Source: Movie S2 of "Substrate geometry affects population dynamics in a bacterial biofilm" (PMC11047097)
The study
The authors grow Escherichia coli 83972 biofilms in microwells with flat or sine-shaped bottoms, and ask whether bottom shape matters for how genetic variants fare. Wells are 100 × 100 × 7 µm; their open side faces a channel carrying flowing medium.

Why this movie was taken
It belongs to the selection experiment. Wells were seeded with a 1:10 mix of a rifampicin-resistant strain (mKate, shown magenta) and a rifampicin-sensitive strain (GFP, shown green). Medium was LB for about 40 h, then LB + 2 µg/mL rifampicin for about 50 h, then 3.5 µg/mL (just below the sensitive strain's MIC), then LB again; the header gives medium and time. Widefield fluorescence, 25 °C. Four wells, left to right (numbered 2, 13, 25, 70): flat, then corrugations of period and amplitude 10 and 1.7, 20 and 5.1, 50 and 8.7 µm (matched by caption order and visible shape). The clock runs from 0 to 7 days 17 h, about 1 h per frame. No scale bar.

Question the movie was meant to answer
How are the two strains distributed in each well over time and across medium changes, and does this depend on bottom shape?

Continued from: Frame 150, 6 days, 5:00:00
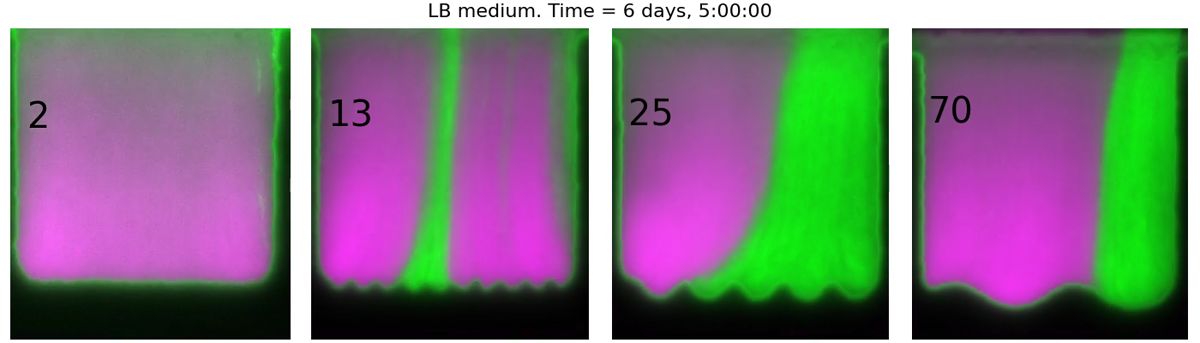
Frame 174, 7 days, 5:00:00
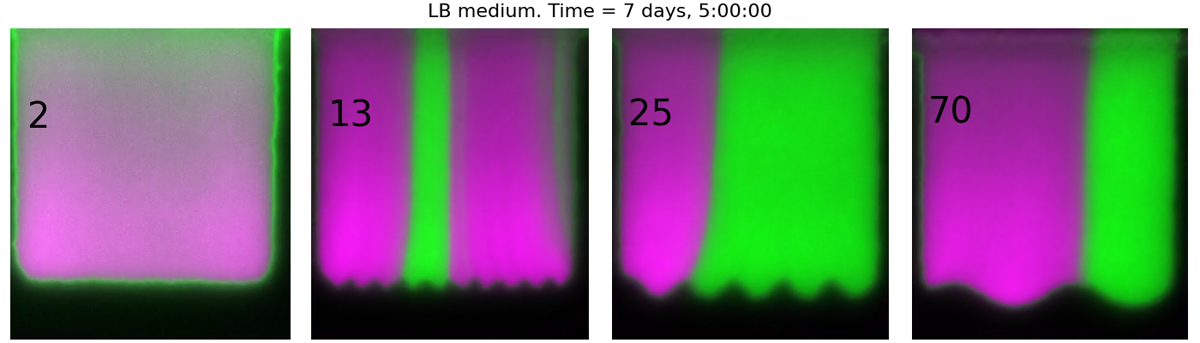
The sensitive lineages complete their recovery in drug-free LB: outlet shares catch up with floor ownership, then settle. In well 25 the GFP sector grows from about a third of the mouth to nearly 60% by 21:00, then barely advances. Its border straightens along most of its depth, while its floor end stays near the crest beside the mKate-held trough. Well 13's GFP lane becomes an almost parallel-sided column. Well 70's border becomes steep, and its GFP cells win back about 4 µm at the floor.

This supports delayed catch-up over persistently weak GFP output. The plateau suggests similar growth of the strains without drug, so outflow again projects the floor pattern to the mouth. Trough shelter would protect mKate roots too, though similar growth alone could explain the still borders.

The flat well remains mKate-filled, but not because every sensitive cell had died. A thin GFP-bright streak lengthens along its side wall to the mouth by about 09:00; then its deep end retreats mouthward and it is gone by about 22:00. These are probably a few survivors that multiplied but, having no floor root, were flushed out.

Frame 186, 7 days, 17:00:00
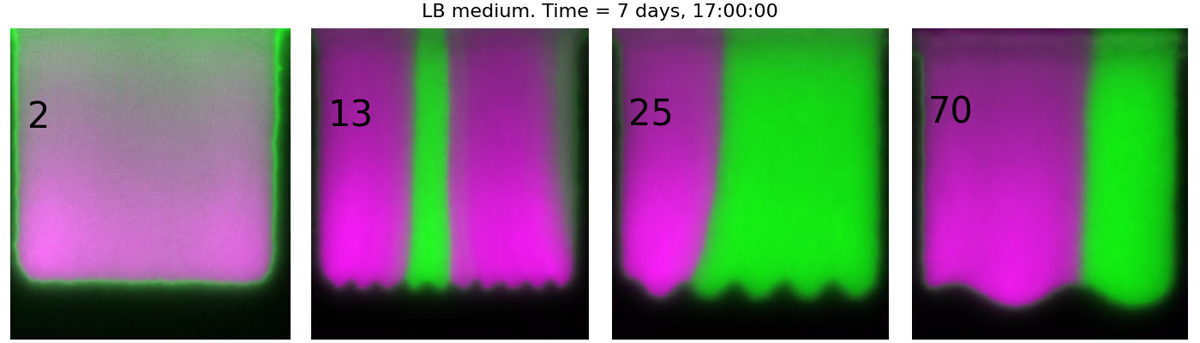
The biofilms have reached a dynamic steady state: after nearly two days without rifampicin, both strains hold their ground, and the floor pattern is simply projected to the mouth. Over these 12 hours the borders in wells 13, 25 and 70 stay put within flicker, including well 25's bend beside its mKate-held trough. Cells are probably still dividing and being washed out, but evenly on both sides. This supports similar drug-free growth, since a clear advantage should bend the lanes, although rooted positions could hide a small one.

mKate stays brightest at depth and dimmer toward the mouth, fitting slower growth and less dilution among deep cells.

The flat well regains no GFP sector. Its diffuse GFP-channel haze near the mouth has no border or root and is probably background. Selection's outcome there has outlasted the drug, while corrugated wells keep both strains. This agrees with trough shelter, but one well per shape and unequal starting roots leave it unproven.

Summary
Each microwell is a dead-end colony whose floor lineages supply the rest. Dividing E. coli push their neighbours toward the mouth, where excess cells leave, so a lineage persists only while rooted at the floor.

In LB, scattered clumps filled the wells within about 7 h. Well 13 lost much of its mat at 10–11 h and well 25 was partly disrupted at 14 h; both refilled. By about 2 days, growth had combed the mixed strains into lanes. Low rifampicin, from 1 day 19 h, brought no general sweep.

High rifampicin began at 3 days 21 h. GFP dimmed in all four wells from about five hours later, and mKate lanes bulged at depth by 4 days 13 h. Resistant cells lined nearly the whole flat floor by 4 days 19 h and undercut its GFP sectors, which were gone by about 5 days 8 h, while trough-rooted GFP lineages survived in the corrugated wells. LB returned at 5 days 18 h. GFP cells then regained outlet share, and borders were nearly still from about 6 days 21 h. In the flat well only a thin wall streak of GFP cells regrew, and it was flushed out by about 6 days 22 h.

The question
The movie shows the distributions clearly but answers the role of bottom shape only partly. Without drug or at the low dose, both strains formed floor-rooted lanes in every well. By 6 days 0 h, the flat well was filled with mKate cells, while GFP cells kept about two troughs in well 13, most troughs in well 25 and most of one broad trough in well 70. At 7 days 17 h these floor patterns extended to the mouths. In wells 25 and 70 the floor borders stalled while drug was still present, which agrees with corrugations sheltering roots. However, well 70's border passed its crest by about 12 µm before stopping, so crests are not firm barriers. There is also one well per shape, survival did not rank simply with corrugation size, and just before the expansion mKate cells held about 40% of the flat floor against roughly 7–27% of the corrugated floors. In the companion growth movie, with four wells per shape and no medium switch marked, most borders settle after the first day or so in flat and corrugated wells alike, so any shape effect here concerns selection more than lane formation.

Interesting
Lane borders may report relative growth. Well 25's border slanted under high rifampicin and steepened within hours in LB, while its floor end barely moved. Resistant cells probably gained outflow before floor territory. I am fairly confident; velocity mapping of sparsely labelled cells across drug steps would test it.

Surviving GFP cells in wells 25 and 70 brightened first near the mouth, then deeper (from about 5 days 23 h to 6 days 5 h), whereas well 13's narrow lane showed no clear order. The delay may reflect nutrient-limited growth or synthesis, or oxygen-limited GFP maturation. The order is clear in those two wells but the cause is not. Growth-rate and oxygen reporters, or wells of different depths, could separate these explanations.

The flat well's GFP streak suggests that losing the floor, rather than being killed outright, is what removes the sensitive strain: a few survivors multiplied after drug removal and were still exported. I am moderately confident; tracking these cells at single-cell resolution would test it.

Wells 13 and 25 lost biomass abruptly at different times before drug exposure. Local detachment under growth pressure is plausible, and such losses could reset which lineages hold roots; flow disturbances remain possible. My confidence is low to moderate. Faster imaging, pressure recording and adhesion mutants in replicate wells would test this.

